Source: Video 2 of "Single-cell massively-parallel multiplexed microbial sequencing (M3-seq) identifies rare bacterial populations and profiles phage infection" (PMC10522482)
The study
The authors develop a method to sequence RNA from very many single bacterial cells, apply it to several growth stages and treatments, and follow up some of the findings by microscopy of reporter strains.

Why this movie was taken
It is part of the follow-up on the gad genes. gadA and gadB encode glutamate decarboxylases, enzymes that consume protons and so make the cytoplasm less acidic. E. coli MG1655 carries a plasmid with a GFP variant (GFPmut2) driven by the gadB promoter, so green reports gadB promoter-driven GFP. Cells were grown to early stationary phase (OD about 2.8), moved to an acidic LB pad and imaged over time. The caption gives pH 3.0; the methods give pH 3.5 and say propidium iodide, a dead-cell stain, was added, but only GFP (green) and phase contrast (grey) are overlaid here. Single panel, 25 frames. Frame interval and scale are not given for this movie.

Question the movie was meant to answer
What happens to the gadB reporter signal in individual cells while they are exposed to strong acid?

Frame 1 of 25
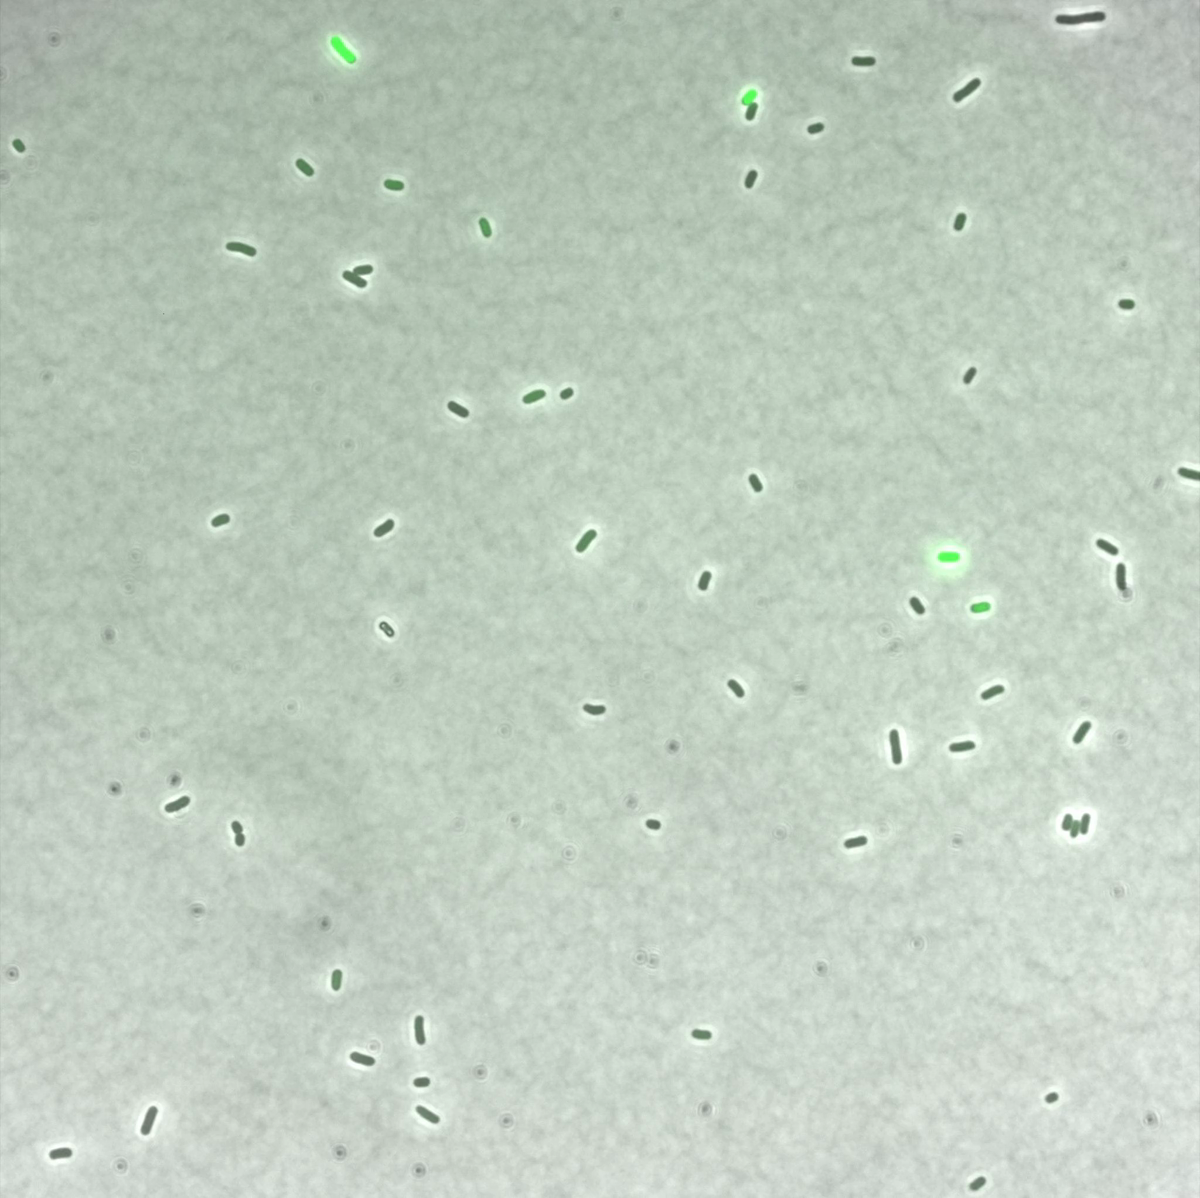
These E. coli are entering stationary phase, when RpoS and regulators such as GadE and GadX are known to switch on glutamate-dependent acid resistance. GadA and GadB consume a cytoplasmic proton each time they decarboxylate glutamate to GABA, and the GadC antiporter swaps that GABA for fresh glutamate outside. The plasmid reports gadB promoter activity as accumulated GFPmut2, not the enzyme itself. The acid pad now tests how cells that differ in this reporter fare as protons leak in.

The population is strongly split at the start: of roughly fifty cells, three are intensely fluorescent, one or two are intermediate, several are faint, and most are close to background. One bright cell touches a dark neighbour, so local conditions alone are unlikely to explain the difference. Because GFP needs time to be made and mature, the bright cells probably switched the promoter on in culture, before the acid, though the delay before this frame is unknown.

Nearly all cells are phase-dark rods, indicating dense, retained cytoplasm, though this does not prove viability. One pale-centred cell has probably already lost contents. GFPmut2 dims at low pH, so some weak signals could partly reflect cytoplasm that is already acidified rather than a silent promoter.

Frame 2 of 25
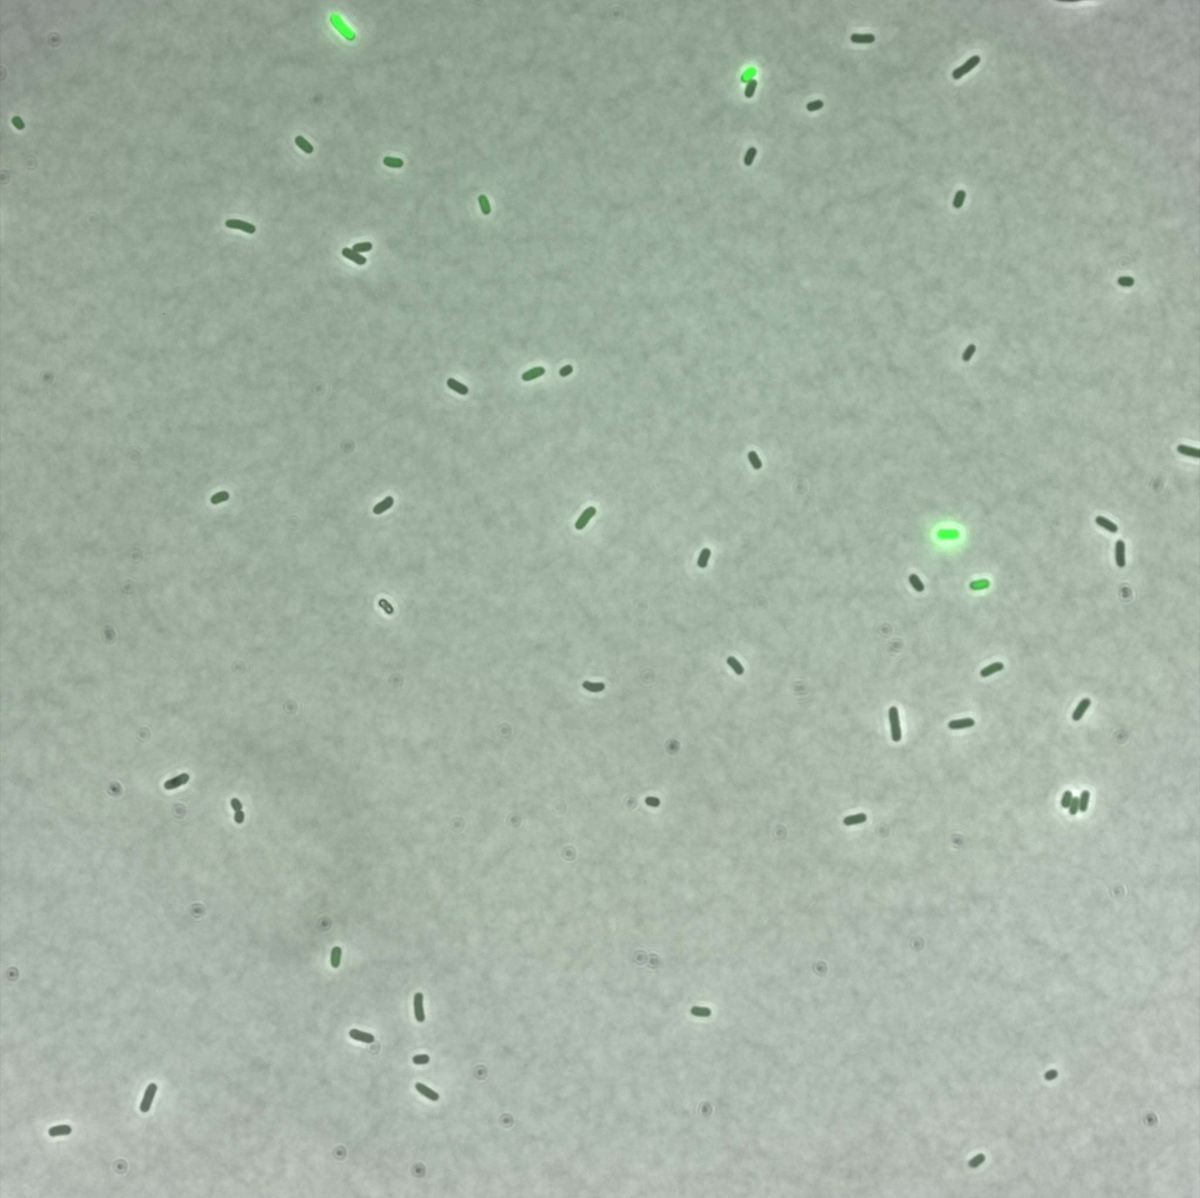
The population's split in gadB reporter level persists over this first interval. The three strongly fluorescent cells and their intermediate neighbour keep their GFP, and no dark cell has clearly switched on. Retained GFP suggests that these cells still have intact envelopes. Because GFPmut2 is known to dim as pH falls, it also argues against severe acidification of their cytoplasm. The cores of the strongest cells are saturated, however, so a modest rise or fall there would be hidden, and the phase image has darkened across the whole field, which makes GFP look relatively stronger without any new GFP.

The rods show no elongation or division, and nearly all remain evenly phase-dark. That fits growth arrest in acid, although the interval is unknown and may simply be too short to show growth. The pale-centred cell is unchanged, consistent with damage that predates the movie. All the cells shift together, which is field drift rather than motility, so the long cell leaving the field has not lysed.

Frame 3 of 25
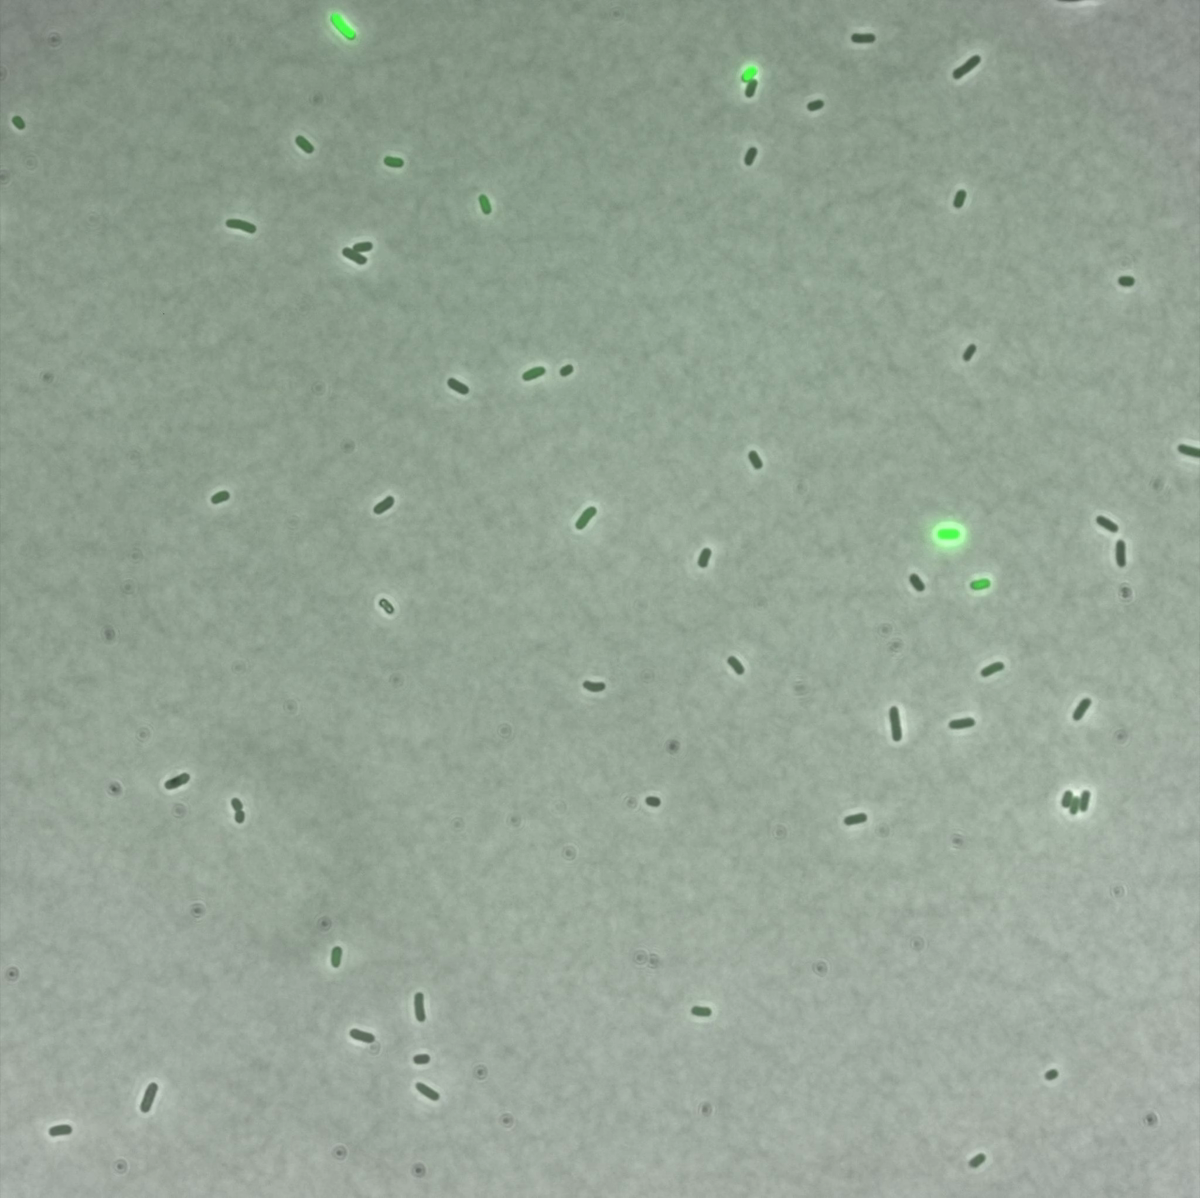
The population again holds its state: the same three cells stay strongly fluorescent, the intermediate cell keeps its GFP, and no dark cell has become a clear reporter-positive cell. GFPmut2 is a stable protein that non-growing cells do not dilute by division, so this persistence reports promoter activity from before the movie and cannot show whether gadB is being transcribed now. Dark cells could still be inducing it, because strong acid probably slows protein synthesis and fluorescence would lag behind.

The brightest cell has a slightly stronger glow around it, but its core is saturated and the phase image behind it is still darkening, which exposes more of the glow, so I would not read this as new GFP synthesis or leakage. The other rods remain phase-dark without visible growth, including the cluster of three touching cells, and no further cell has clearly turned pale. Acid has therefore caused no clear loss of cell contents in this interval, with or without a strong reporter signal.

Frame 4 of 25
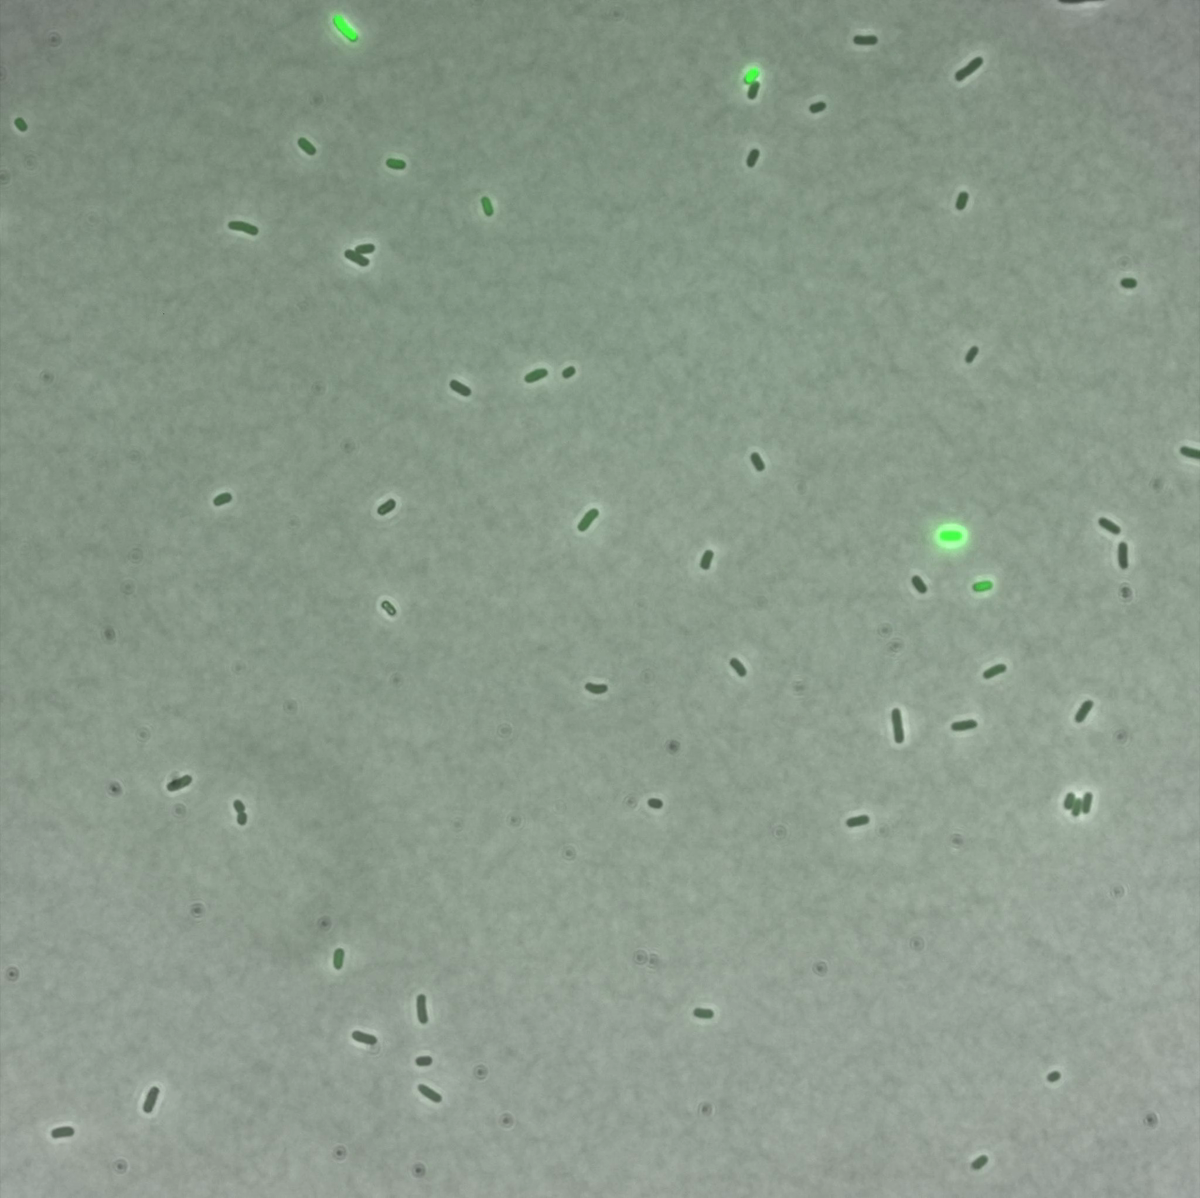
The acid's first visible effects now appear, and they start in cells with little gadB reporter signal. Two dark rods abruptly become about 14% shorter and lose their even density, turning grainy inside, while their neighbours stay smooth and full length. That is probably loss of turgor as the envelope starts to fail; in E. coli, osmotic pressure normally inflates the cell (PMC3325977). Their neighbours do not change with them, so focus is not the cause.

One faintly fluorescent rod has also lost nearly half its GFP since the start, while other faint cells have lost little. So uneven a loss argues against photobleaching and fits early acidification of that cell, which would quench GFPmut2, although slow leakage is possible. The three strong cells hold their signal, with saturated cores that hide moderate changes. The intermediate cell beside the brightest one is a better gauge and is only slightly dimmer.

No dark cell has switched on, and no rod lengthens or divides. Most rods with little reporter signal, including the dark neighbour touching a strong cell, still keep their dense, even contents.

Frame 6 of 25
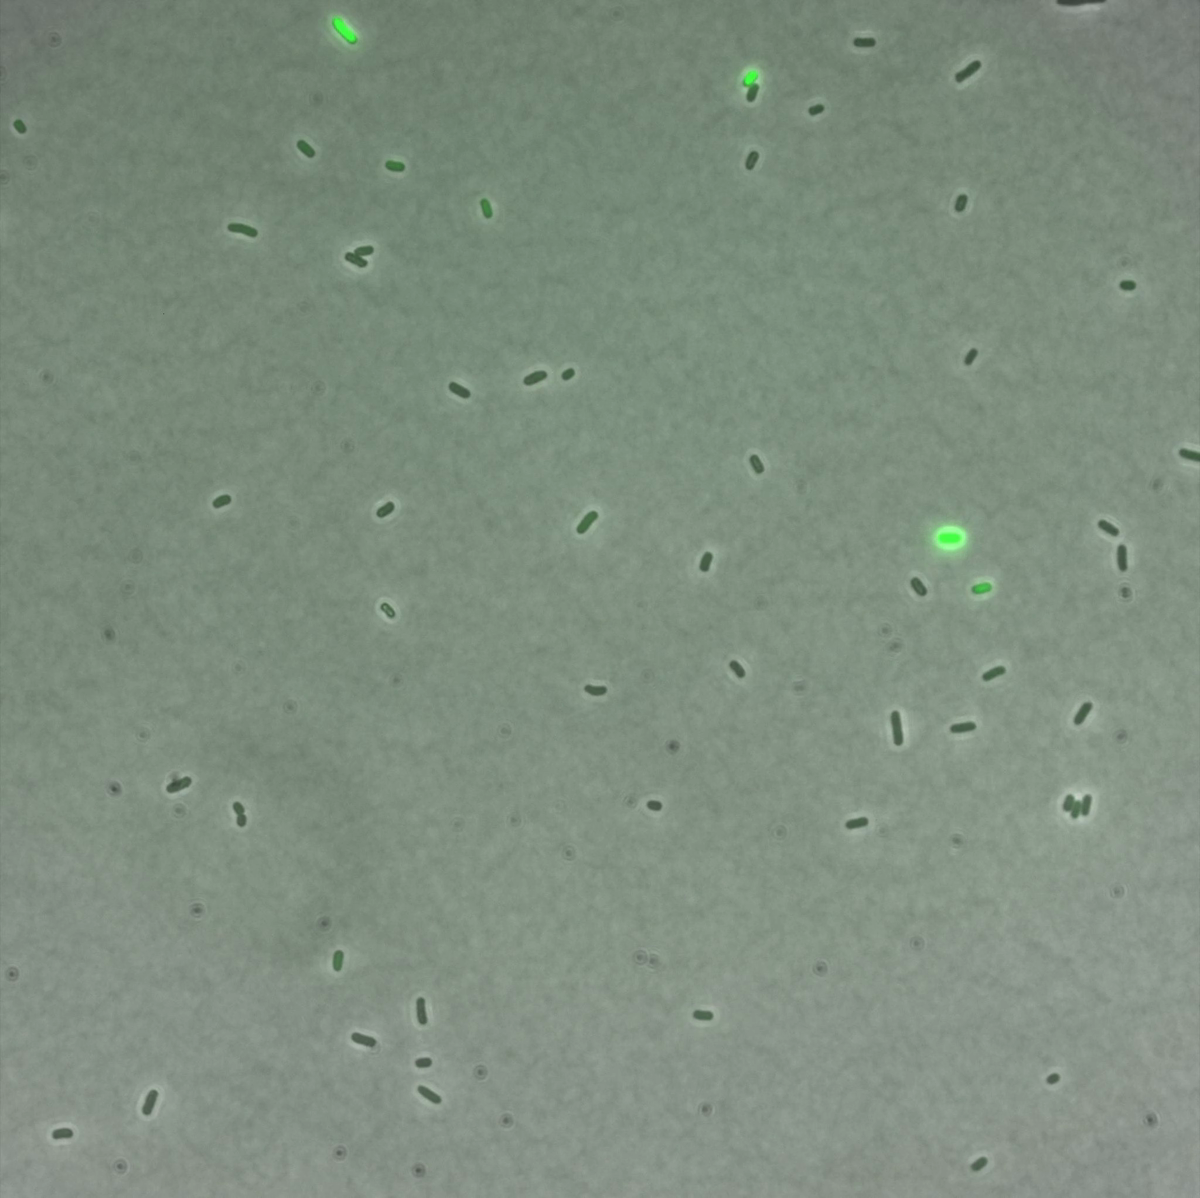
Single cells now fail one after another, mostly those with little or no gadB reporter signal. The faint rod that was already fading falls to background GFP and turns paler, the first complete reporter loss of the movie. Several dark rods, including the neighbour of the brightest cell and one rod of a touching pair, develop a pale interior inside a dark rim, and two more become abruptly shorter. A paler interior means that dry mass has left, spread out or clumped toward the edges. GFP going at the same moment fits a sudden envelope failure that lets protons in, and perhaps solutes and GFP out. Neighbouring rods stay smooth, so focus does not explain it.

The intermediate cell and the weaker reporter-positive cell farther away barely change in this interval, as do the strong cells, whose cores remain saturated. Continued GFP in these cells indicates that their cytoplasm is not yet strongly acidified. No dark cell has switched on, and no rod has grown or divided.

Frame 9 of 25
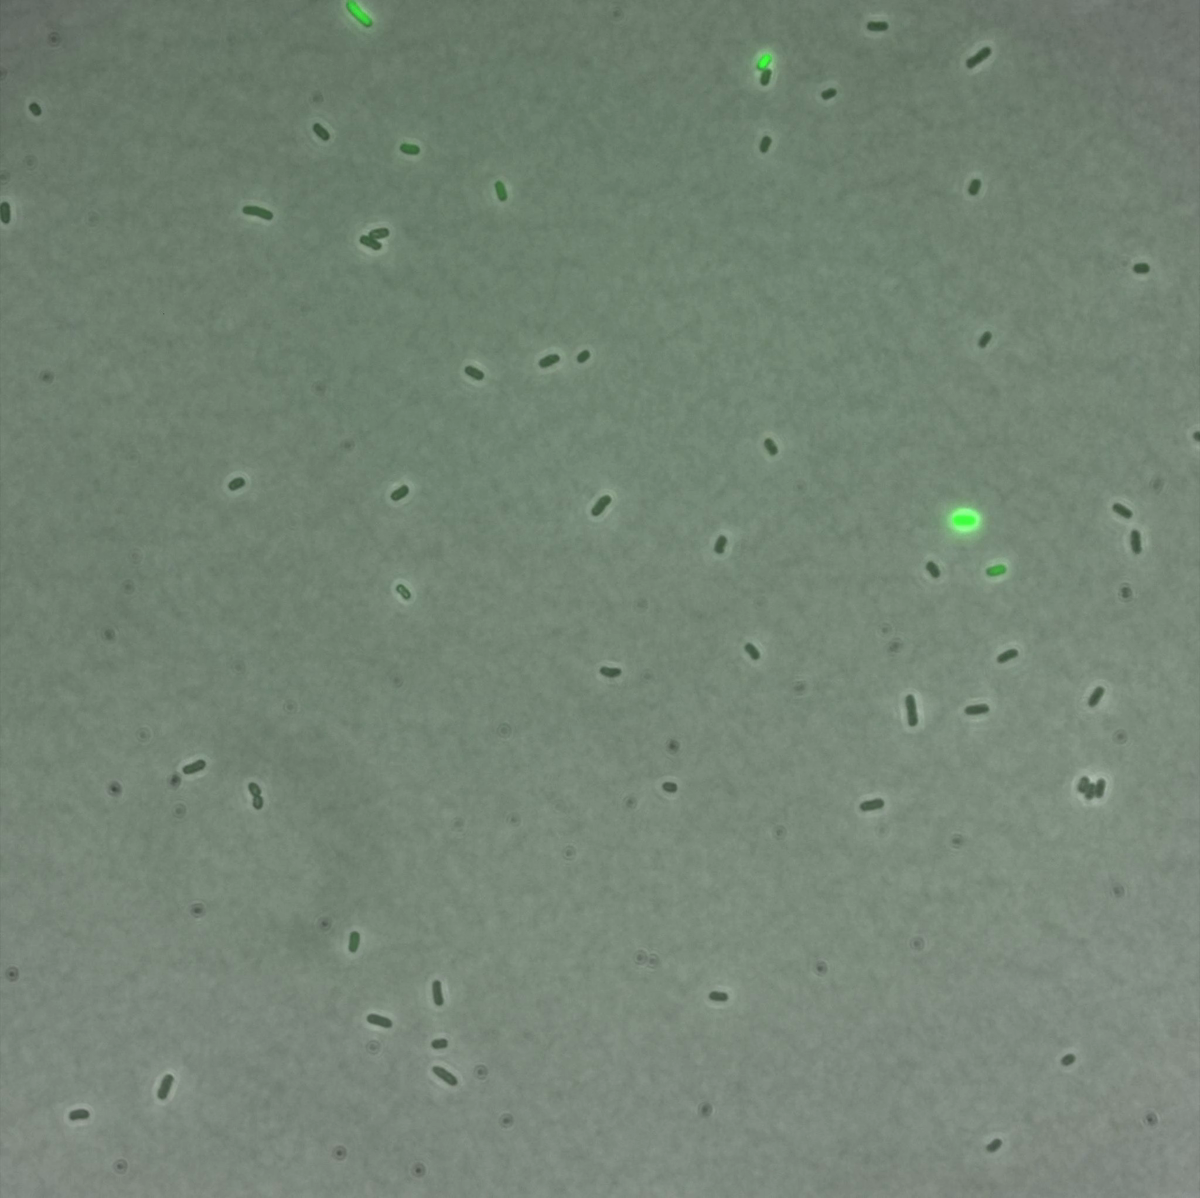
Collapse spreads through most of the population. In these three frames about 25 rods, nearly all with faint or no reporter signal, become abruptly shorter by roughly 12% and stay so. Many first show a pale interior for a frame or two, as the second rod of the touching pair does now, then darken again with a grainy texture. The dark neighbour of the brightest cell has gone through both steps. Probably the envelope fails, turgor is lost, and proteins coagulate as acid enters: in extracts, half of a typical E. coli protein has left solution by about pH 5.1 (PMC13339084). The rods change in different frames, so this is not a focus shift.

Several faint reporter cells drop to background as they change, linking GFP loss to the structural collapse. The brighter positive cells still hold out, but the intermediate cell has lost about 15% of its signal, the weaker positive cell is duller, and the strong cell near the field edge has just begun to fade. Slow dimming fits partial acidification, with photobleaching possible. The brightest cell stays saturated. No dark cell has switched on, and none grows or divides.

